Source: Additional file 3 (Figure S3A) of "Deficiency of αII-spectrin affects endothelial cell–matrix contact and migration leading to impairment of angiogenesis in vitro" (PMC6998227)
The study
The authors lower αII-spectrin, a protein of the membrane skeleton, with siRNA or shRNA in primary human umbilical vein endothelial cells (HUVECs) and the microvascular line HMEC-1, and examine cell shape, actin, adhesion, movement and capillary tube formation in culture.

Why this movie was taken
It is the control of a pair of movies. Living HUVECs expressing GFP-actin (green, reports actin) were transfected with non-relevant siRNA, which does not target spectrin, and filmed by video microscopy after plating on laminin; the companion movie shows siRNA against αII-spectrin. Single panel, one green channel, 53 frames. The caption cites Fig. 2c, but the paper has only Fig. 2a and 2b; Fig. 2b fits (stills cover about 5 to 30 min after plating). Frame interval, exact start time and scale are not given. A small white "c" is printed near the centre; its meaning is not stated, and the strip at the right is blank.

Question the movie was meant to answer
How do the shape, position and actin distribution of a control endothelial cell behave over time on laminin?

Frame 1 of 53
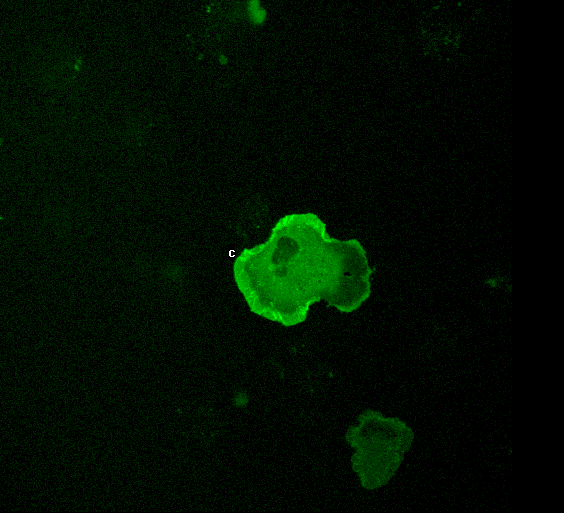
An endothelial cell that has landed on laminin has to turn adhesion into shape. From other work, integrins bind laminin and signal through Rac to Arp2/3, which builds branched actin that pushes the membrane outward as lamellipodia, while myosin pulls back and new adhesions hold the gains. The spectrin skeleton lies beneath the membrane and links it to actin. This cell received non-relevant siRNA, so its spectrin should be intact, and it sets the baseline for how a control HUVEC spreads, polarises or moves.

The cell is already attached and flattened, with several lobes separated by concave edges, so it is extending in several directions and has no single clear front yet. GFP-actin, which reports both monomers and filaments, is concentrated in a broad, faintly ribbed band around most lobes, as expected of dense lamellipodial actin. One lobe differs: its interior is dim with a thin actin rim and a small gap, probably a thinner sheet holding little cytoplasm. Whether it is advancing or being left behind cannot be told from one frame. The off-centre dark oval is probably the nucleus, and no thick stress fibres are visible. A neighbouring cell, dimmer probably because it expresses less GFP-actin, is also spread with a ragged edge.

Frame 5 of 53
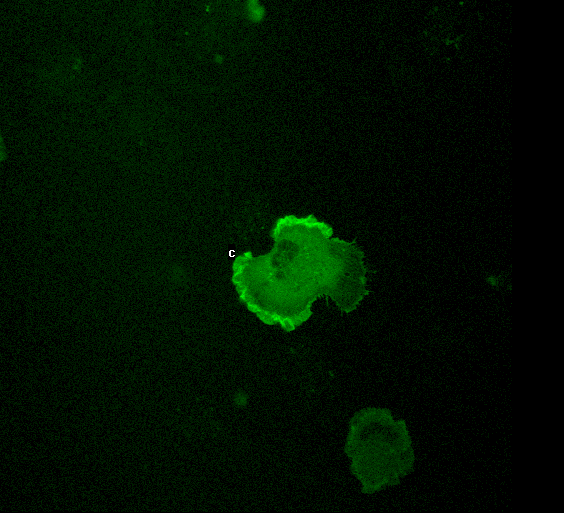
The cell is starting to sort its edge into active and quieter stretches. On the upper lobe and around the opposite, outer flank, the broad, fairly smooth actin band has become a narrower, scalloped one with bright ridges, while the outline advances only slightly, mostly at the lower lobe. This fits ruffling: actin still assembles at the membrane, but parts of the sheet probably fold up or flow back before new adhesions to laminin hold them. Between these lobes the edge draws in toward the nucleus, probably pulled by myosin or simply not pushed out.

The dim lobe loses its continuous actin rim, recedes slightly and bristles with fine spikes; its gap has shrunk to almost nothing. The spikes, also seen in the adjacent notch, are probably retraction fibres, though filopodia are possible. This weakly favours a lobe being left behind, but the cell has not yet clearly moved away from it. The neighbour has filled in its side notch and become rounder, so it is still spreading.

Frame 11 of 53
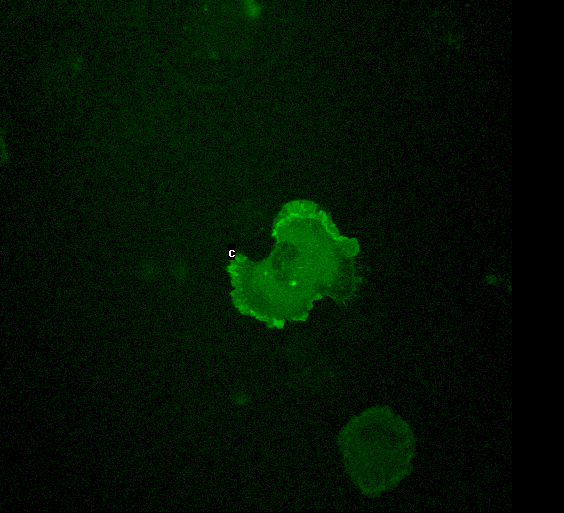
The cell now commits more of its protrusion to the upper lobe while the dim lobe opposite the outer flank withdraws. The upper edge first pushes out briefly and thickens into a ruffled band, then sends a thinner, smooth-rimmed lamellipodium well past it. The bright band remains at the base of this sheet, probably where actin flowing back from the edge is compacted by myosin against the thicker lamella, though leftover ruffle is possible. A small new lobe also pushes out beside the dim one, so protrusion is spreading along this side.

The dim lobe shrinks toward the cell body, leaving fine straight fibres across the ground it gave up. This strengthens the reading that they are retraction fibres still held by adhesions, and that this part is being left behind. The outer flank keeps ruffling with little net gain, and the nucleus barely moves, so the cell is reshaping rather than migrating. Bright interior actin spots appear late; their nature is unclear. The neighbour becomes smoother and rounder, without an obvious front.

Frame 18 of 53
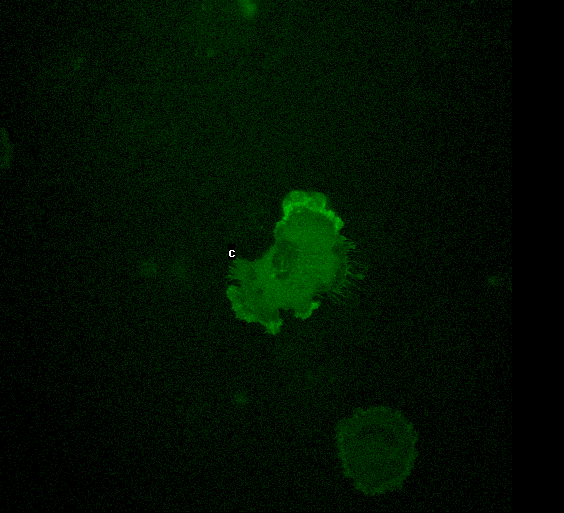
The cell is concentrating protrusion at two opposite ends while its side withdraws, so it begins to elongate. At the upper lobe, the lamellipodium first collapses into a bright, jagged ruffle, then re-extends as smooth-rimmed lobes slightly beyond its earlier limit. This cycle fits actin assembly pushing the sheet out, followed by retrograde flow and folding where adhesion to laminin is weak; the band again left at the base supports compaction of that actin.

The dim lobe is now gone, leaving a dense fringe of fibres along that side. The small new lobe beside it collapses too, so protrusion did not spread there as I suggested. The outer flank loses its actin band at its upper corner, which frays into spikes, while its lower part keeps protruding and a notch splits the lower edge, probably by local retraction. The nucleus stays put, so this is still reshaping, not migration. The interior actin spots vanish almost immediately, so they were short-lived or moved out of focus. The neighbour stays round, with a finely scalloped edge.

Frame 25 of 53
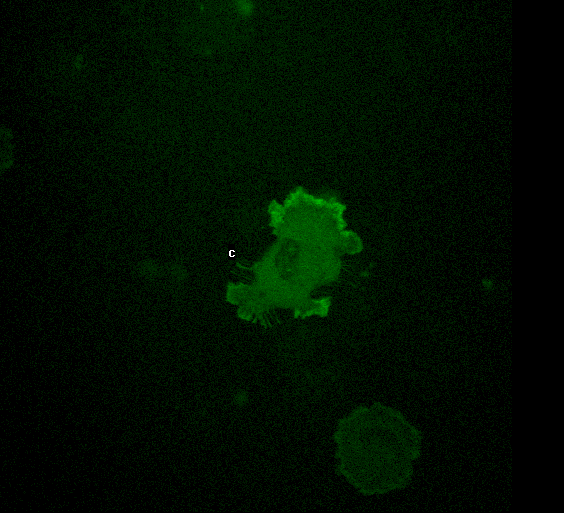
The cell is widening its upper front while its lower end breaks into two narrow lobes. At the front, smooth lobes collapse into bright ruffles and new ones emerge beside them, so the sheet gains mostly at its flanks. This fits repeated actin-driven protrusion that adhesions to laminin only partly stabilise.

Between the two lower lobes, the margin retracts and leaves fibres, as does the upper corner of the outer flank, probably under myosin tension. One lobe holds its position on the outer flank, and the other pushes out sideways with dense actin.

On the withdrawn side, the fringe of fibres thins, and near the dim lobe's old border two small actin-bearing remnants stay on the laminin after losing any visible link to the cell. At least some fibres therefore probably broke and left their tips attached, which strengthens the retraction-fibre reading; others may have released or been reabsorbed. A rounded, actin-rimmed lobe grows above the fringe over several frames, probably a small lamellipodium, though a bleb is possible. This weakens my simple two-ended elongation reading: protrusion is returning to the side. The nucleus hardly moves, so migration is still not evident. The neighbour stays round and slightly wider.

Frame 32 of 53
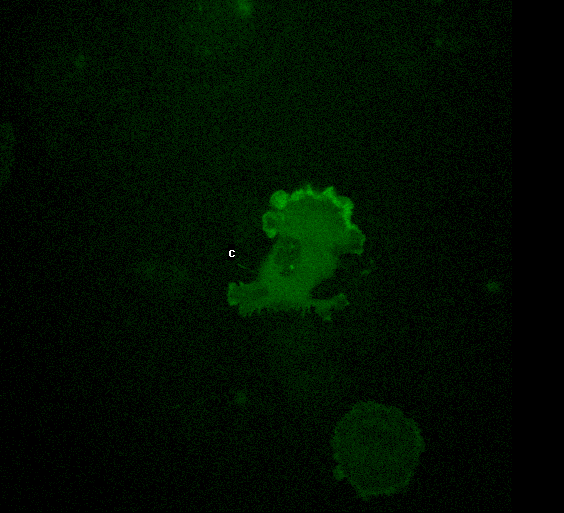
The cell is settling into a broad, actin-rich front and a lower end carried on two narrow arms, with a slimmer body between them. The front still cycles: thin lobes push past its crest, most clearly at the corner nearer the withdrawn side, then collapse back into bright actin folds, so there is almost no net advance. At the opposite corner, rounded actin-rimmed lobes appear, probably curled ruffles, though blebs are possible.

The lobe on the withdrawn side persists, broadens and becomes angular, favouring a lamellipodium over a bleb. It joins the front while the side below draws inward, so protrusion has not returned to the whole side.

The sideways lower lobe first extends, then narrows and loses its dense actin tip, suggesting that assembly slows there while tension thins the arm. Fibres between the arms shorten, probably through release or reabsorption. A small actin spot beside the nucleus now persists, its nature unclear. The nucleus stays put. The neighbour spreads slightly and forms a small edge bud.

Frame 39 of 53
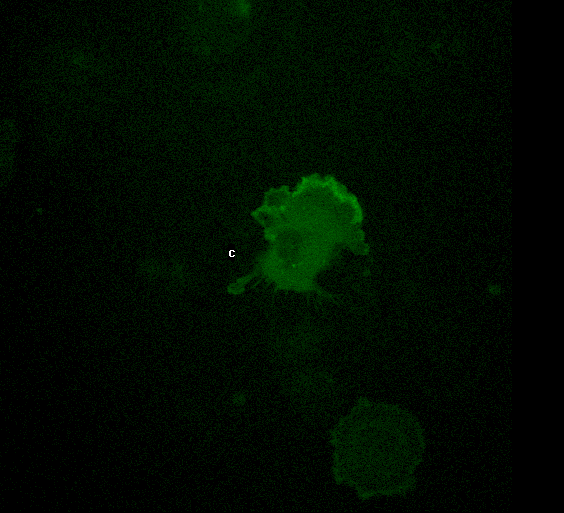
The cell is giving up its lower end while keeping its front, so it now has a clear front-rear axis and its body starts to follow. Both lower arms fail, so the two-armed shape I thought it was settling into was transient. The sideways arm thins into fibres, and the arm on the outer flank loses its sheet until a thin stalk ends in a small bulb, probably held by a last adhesion to laminin. The margin between them pulls up toward the nucleus, fastest late in the interval, and leaves a fringe of retraction fibres. This fits myosin tension overcoming weakening rear adhesions.

The front extends a smooth lobe that collapses into ruffles, yet ends farther out, by about a tenth of the cell's diameter, with dense actin along its edge. The rounded corner lobes become angular, actin-rimmed sheets, favouring ruffles or small lamellipodia over blebs. The nucleus, almost still until now, moves its centre frontward by about a quarter of its width, mainly because its rear end is drawn up. Front, nucleus and rear now shift the same way, so polarisation is probably turning into slow travel. The neighbour's bud merges into its edge, and it stays round.

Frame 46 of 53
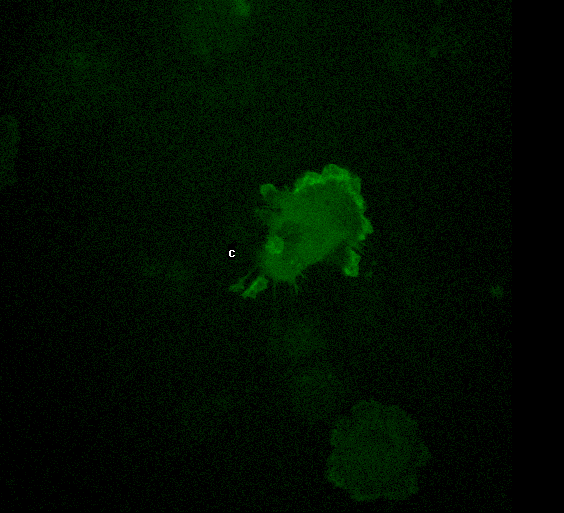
The cell travels slowly frontward as it draws in the rear margin on the withdrawn side until it forms a straight, oblique edge. Myosin tension probably drives this, and the fibres there thin as their last adhesions release. The front pushes out a smooth sheet, which quickly folds into dense ruffles; new lobes follow, leaving a modest advance toward the withdrawn side. The whole nucleus moves frontward by roughly a third of its width, about as far as the front gains, so the cell body is carried along rather than merely reshaped.

Retraction is not purely passive: a small actin-rich lobe grows beside the fading bulb on the outer flank. On the withdrawn side, the older lobe shrinks to fine fibres while a new actin-rich one emerges just behind it. Both new lobes seem joined to the body by thin links, so they are probably local lamellipodia regrowing from remaining attached fibres. The front's outer corner shrinks to one lobe and spikes.

An actin patch grows from the outer edge next to the nucleus, slides rearward along it and becomes ring-like where it overlaps the nuclear margin, probably a dorsal ruffle or inward-folded margin. The neighbour becomes more lobed but stays unpolarised.

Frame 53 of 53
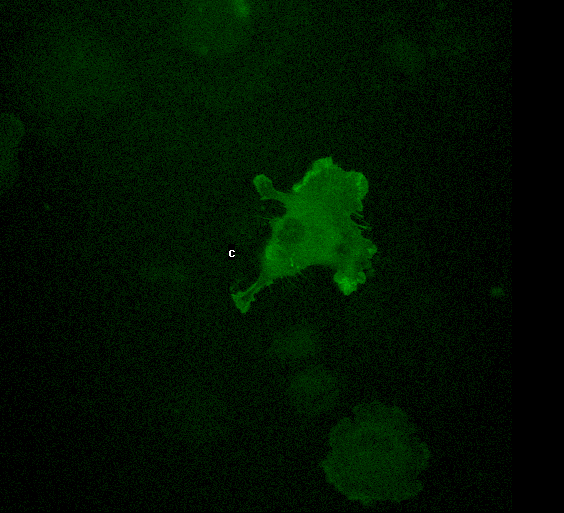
The cell stalls its frontward travel and becomes multipolar, so its single front-rear axis was transient. The lobe on the withdrawn side grows fastest: it widens within a few frames, merges broadly with the body and ends in dense, ruffled actin. The lobe near the old rear bulb lengthens and flares into a foot on a tapering stalk, and the outer-corner lobe gains a thicker neck. The two rear arms mostly reoccupy laminin that the cell held before, which supports regrowth from remaining fibres and adhesions, with cytoplasm probably filling the links; the outer-corner lobe instead reaches new ground. The edges between the arms curve inward, as expected when myosin tension pulls between discrete adhesions.

The front advances slightly at its crest, then its actin band thins and breaks up along the side nearer the withdrawn flank, where a notch with fibres opens. The actin patch beside the nucleus loses its ring and fades, which favours a transient ruffle.

The nucleus has now nearly stopped, as expected if the arms pull in opposing directions. The movement was therefore a short pulse that coincided with rear retraction and ended as the arms regrew. It carried the cell body by about one nuclear width, less than the cell's own length. The neighbour remains round and finely scalloped, so control cells differ in shape.

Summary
A spreading endothelial cell shapes itself by balancing actin-driven protrusion against contraction, with adhesions to laminin deciding which gains last; that mechanism comes from other work. Real times are not given, so I use frames.

The main cell starts spread and multilobed, with GFP-actin concentrated along most of its edge (frame 1). By frame 11 the upper lobe sends out a lamellipodium, while the dim lobe opposite the outer flank withdraws, leaving probable retraction fibres. By frame 25 the actin-rich front is broad and the lower end split; by frame 39 the rear has retracted, giving a front-rear axis. By frame 53 new or regrown arms make the cell multipolar.

The front gains ground in steps, in total about half the cell's diameter. The nucleus stays nearly still until about frame 32, then moves frontward, mostly by frame 46 while the rear retracts, and almost stops as the arms regrow; this adds up to about one nuclear width. Remnants left on the laminin do not move with it, so this is slow net displacement in one pulse. The covered area of the main cell hardly changes, whereas the neighbour about doubles its area and stays round.

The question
Partly answered. Shape: the main cell changes from multilobed (frame 1) to front-rear polarised (frames 39 to 46) to multipolar (frame 53), without settling. Position: it moves modestly frontward, mostly between frames 32 and 46, by less than its own length. Actin: GFP-actin moves from a band around most of the edge (frame 1) to ruffles at the front (frames 25 and 39), then also to the arm tips (frame 53); no thick stress fibres appear. Brightness roughly halves by frame 39 in both cells and also falls in debris, then partly recovers, so bleaching or focus may contribute and only the distribution is reliable.

The companion movie's spectrin-depleted cell starts small and round, spreads and stays in place. It is filmed from an earlier stage than this already spread cell, and this control's neighbour also spreads round, so one pair cannot show that spectrin makes the difference. With one main cell, one neighbour and no interval or scale, typical behaviour, speed and spectrin's role remain unanswered.

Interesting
1. The two rear arms grow back over ground the cell had given up. After retraction (frame 39), a foot grows near the old rear bulb and an actin-rich lobe on the withdrawn side (frame 53), mostly inside the earlier footprint. Remaining fibres and adhesions may seed regrowth, as daughter cells respread along retraction fibres after division [PMC7614879]. Sure of the location, less of the cause. Test: image membrane and paxillin together, then cut single fibres with a laser.

2. The front advances although its lobes repeatedly collapse into ruffles. In frame 11 a bright band lies at the base of a new sheet, suggesting a ratchet in which compacted actin and new adhesions hold part of each gain; in other spreading cells, new adhesions slow actin flow and draw the lamellipodium's base forward [PMC2535565]. Sure of the advance, unsure of the mechanism. Test: kymographs with actin speckles and paxillin, with myosin or Arp2/3 inhibited.

3. The dimmer neighbour spreads evenly while the main cell polarises. It begins about a third as large and is still growing, so it may have landed later; GFP-actin level may also affect behaviour. Low confidence, from two cells. Test: time each landing and compare many cells across expression levels, including Lifeact-labelled cells.

